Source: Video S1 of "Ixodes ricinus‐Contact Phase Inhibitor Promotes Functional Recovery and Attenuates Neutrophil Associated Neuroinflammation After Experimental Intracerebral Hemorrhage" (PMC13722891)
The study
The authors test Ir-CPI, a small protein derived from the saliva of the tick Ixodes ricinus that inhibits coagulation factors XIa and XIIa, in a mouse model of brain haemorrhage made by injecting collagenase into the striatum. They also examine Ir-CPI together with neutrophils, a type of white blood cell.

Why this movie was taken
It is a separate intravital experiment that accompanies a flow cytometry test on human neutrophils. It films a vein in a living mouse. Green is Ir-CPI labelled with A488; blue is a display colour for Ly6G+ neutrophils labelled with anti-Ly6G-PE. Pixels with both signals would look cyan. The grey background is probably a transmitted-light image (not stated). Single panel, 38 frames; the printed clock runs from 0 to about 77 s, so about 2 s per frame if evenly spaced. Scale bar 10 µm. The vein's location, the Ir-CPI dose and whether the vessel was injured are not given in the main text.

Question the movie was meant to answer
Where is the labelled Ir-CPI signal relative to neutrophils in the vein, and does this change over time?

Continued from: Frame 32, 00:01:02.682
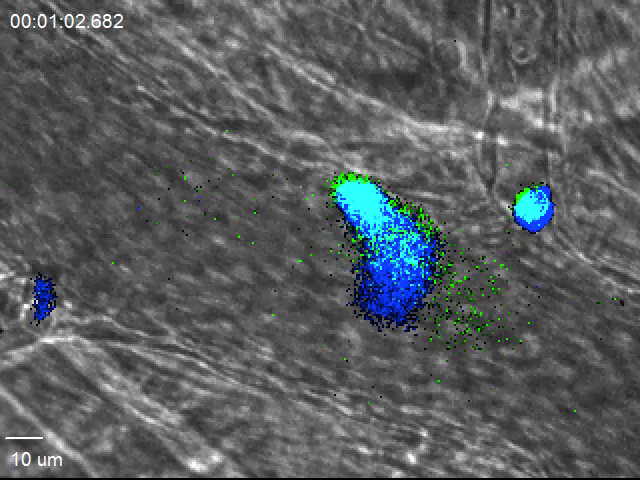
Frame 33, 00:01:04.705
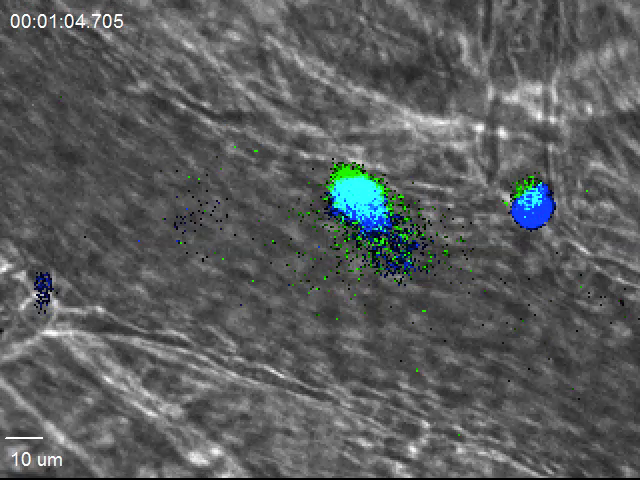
The neutrophils that seemed to gather at the larger cell's site have mostly cleared within 2 s, so the crowding was transient. The bulge into the lumen is gone, leaving the mixed speckle typical of the held, defocused cell, and the diffuse Ir-CPI upstream has gone with it. At 62 s, the Ly6G-rich bulge and the Ir-CPI roughly 20 µm behind it may therefore have been one fast neutrophil in transit, which corrects my reading of an accumulating group. Sparse Ly6G specks far downstream could be that cell defocused, but faint signal was already there, so the link is weak.

The downstream compact neutrophil remains anchored and broadens slightly, with Ir-CPI over most of it; a newcomer resting against it cannot be excluded. Ir-CPI shifts wallward on both compact cells as the vessel walls move the same way by about 2 µm, supporting tissue motion over redistribution. The opposite cell dims in place, still without clear Ir-CPI.

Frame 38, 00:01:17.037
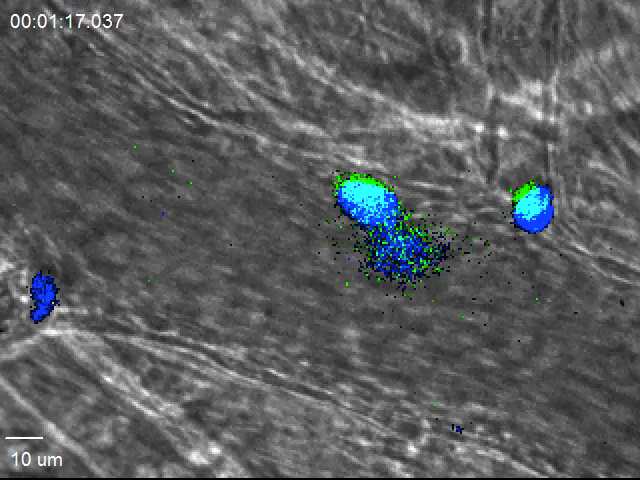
The adhesion pattern outlasts the traffic. The two compact neutrophils and the blurred larger one stay in the vein-wall group for the last 12 s without a clear roller passing. The downstream compact one has crept about 5 µm upstream since 28 s, roughly 6 µm/min. Integrin-dependent crawling is plausible, since neutrophils in inflamed venules crawl at about 10 µm/min [PMC4007766]. The smaller upstream cell has held since time zero. Ir-CPI overlaps nearly two-thirds of its Ly6G signal at 67 s, about a third at 71 s and three-fifths again at 77 s, so no net gain or loss of Ir-CPI is evident.

At the larger site, Ir-CPI brightens briefly upstream at 69 s, perhaps from a passing neutrophil. This site and the opposite cell both fade by 73 s, then regain Ly6G in place by 77 s, favouring refocusing over detachment. Sparse signal far downstream flickers near one area through 73 s, so my suggestion at 64 s that it was the fast neutrophil is unlikely.

The opposite cell returns strongly Ly6G+ but virtually Ir-CPI-free. This supports real variation among held neutrophils, though channel focus may contribute. Ir-CPI associates with many neutrophils, both rolling and held, but the movie cannot separate surface binding from uptake or identify its binding partner.

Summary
Vein-wall adhesion holds some neutrophils while others pass in the blood. At time zero, two Ly6G+ neutrophils near one wall already carry Ir-CPI signal. The smaller one keeps its site to 77 s. A blurred, larger site a little downstream is occupied for most of the movie, but loses almost all detectable Ly6G at 24–26 s, so its cell may have been replaced or gone out of focus. A third compact neutrophil, downstream of both, probably slows and lodges at 12–16 s; from about 26 s the compact cell there creeps slowly upstream. From about 4 s to 62 s, others appear to roll past, at roughly 4–22 µm/s. The pile-ups at 16–22 s and 60–62 s both clear, so most contacts are brief.

Ir-CPI accompanies many of these cells, but trails fast ones by up to 18–19 µm, probably because the channels were captured about 0.6–1 s apart. The cell at the opposite wall shows clear overlap at 4–16 s, then almost none.

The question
The movie answers this partly. Ir-CPI signal lies mainly on or near Ly6G+ neutrophils, with little detectable free in the lumen at this display threshold; a brief Ir-CPI patch without Ly6G at 4 s is an exception, perhaps a neutrophil whose Ly6G was missed. The association is there at 0 s, strong on compact cells at 12 and 38 s, and still there at 77 s. On the smaller arrested neutrophil the overlapped share of Ly6G fluctuates between about one-third and four-fifths, with no consistent gain or loss (about two-thirds at 0 s, three-fifths at 77 s). Trailing Ir-CPI, as at 38 s, probably reflects cell motion. The opposite cell is the main exception among held cells: clear overlap at 12 s, virtually none at 22, 38 and 77 s. The movie cannot separate surface binding from uptake, identify a binding partner, fully exclude spillover, or show any effect on neutrophil function or clotting.

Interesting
1. The downstream compact neutrophil moves about 5 µm against the flow from 26 to 77 s, roughly 6 µm/min, while the smaller arrested cell stays put. Integrin-dependent crawling is plausible: in inflamed mouse venules neutrophils crawl at about 10 µm/min, and 7 µm/min under Mac-1 blockade, but mostly with or across the flow [PMC4007766]. The upstream extension noted at 46 s could then be leading. Confidence is moderate for the movement and lower for crawling as its cause. Earlier displacement, at 22–26 s, may reflect exchange of cells in the pile-up. Longer tracking with Mac-1 or LFA-1 blockade would test it.

2. The opposite neutrophil loses detectable Ir-CPI after about 16 s. It could have released it, been replaced, or left the Ir-CPI channel's focus. Its Ly6G footprint also shrinks by about a third at 10–12 s and fluctuates later, so confidence in a biological loss is low. Simultaneous-channel z-stacks, a labelled control protein and single-stain controls would help; activation markers could show whether Ir-CPI-poor cells differ.

3. Rollers seem to pass held neutrophils more slowly than they leave them: if it is one cell, the roller of 46–56 s averages about 7, then 10–12, then 22 µm/s. Neutrophil–neutrophil capture through L-selectin and PSGL-1, shown in flow chambers [PMC5437312], could contribute, as could obstruction or local endothelial adhesion. Confidence is low, because the signals merge at each contact. Blocking these molecules and comparing bare wall would test it.

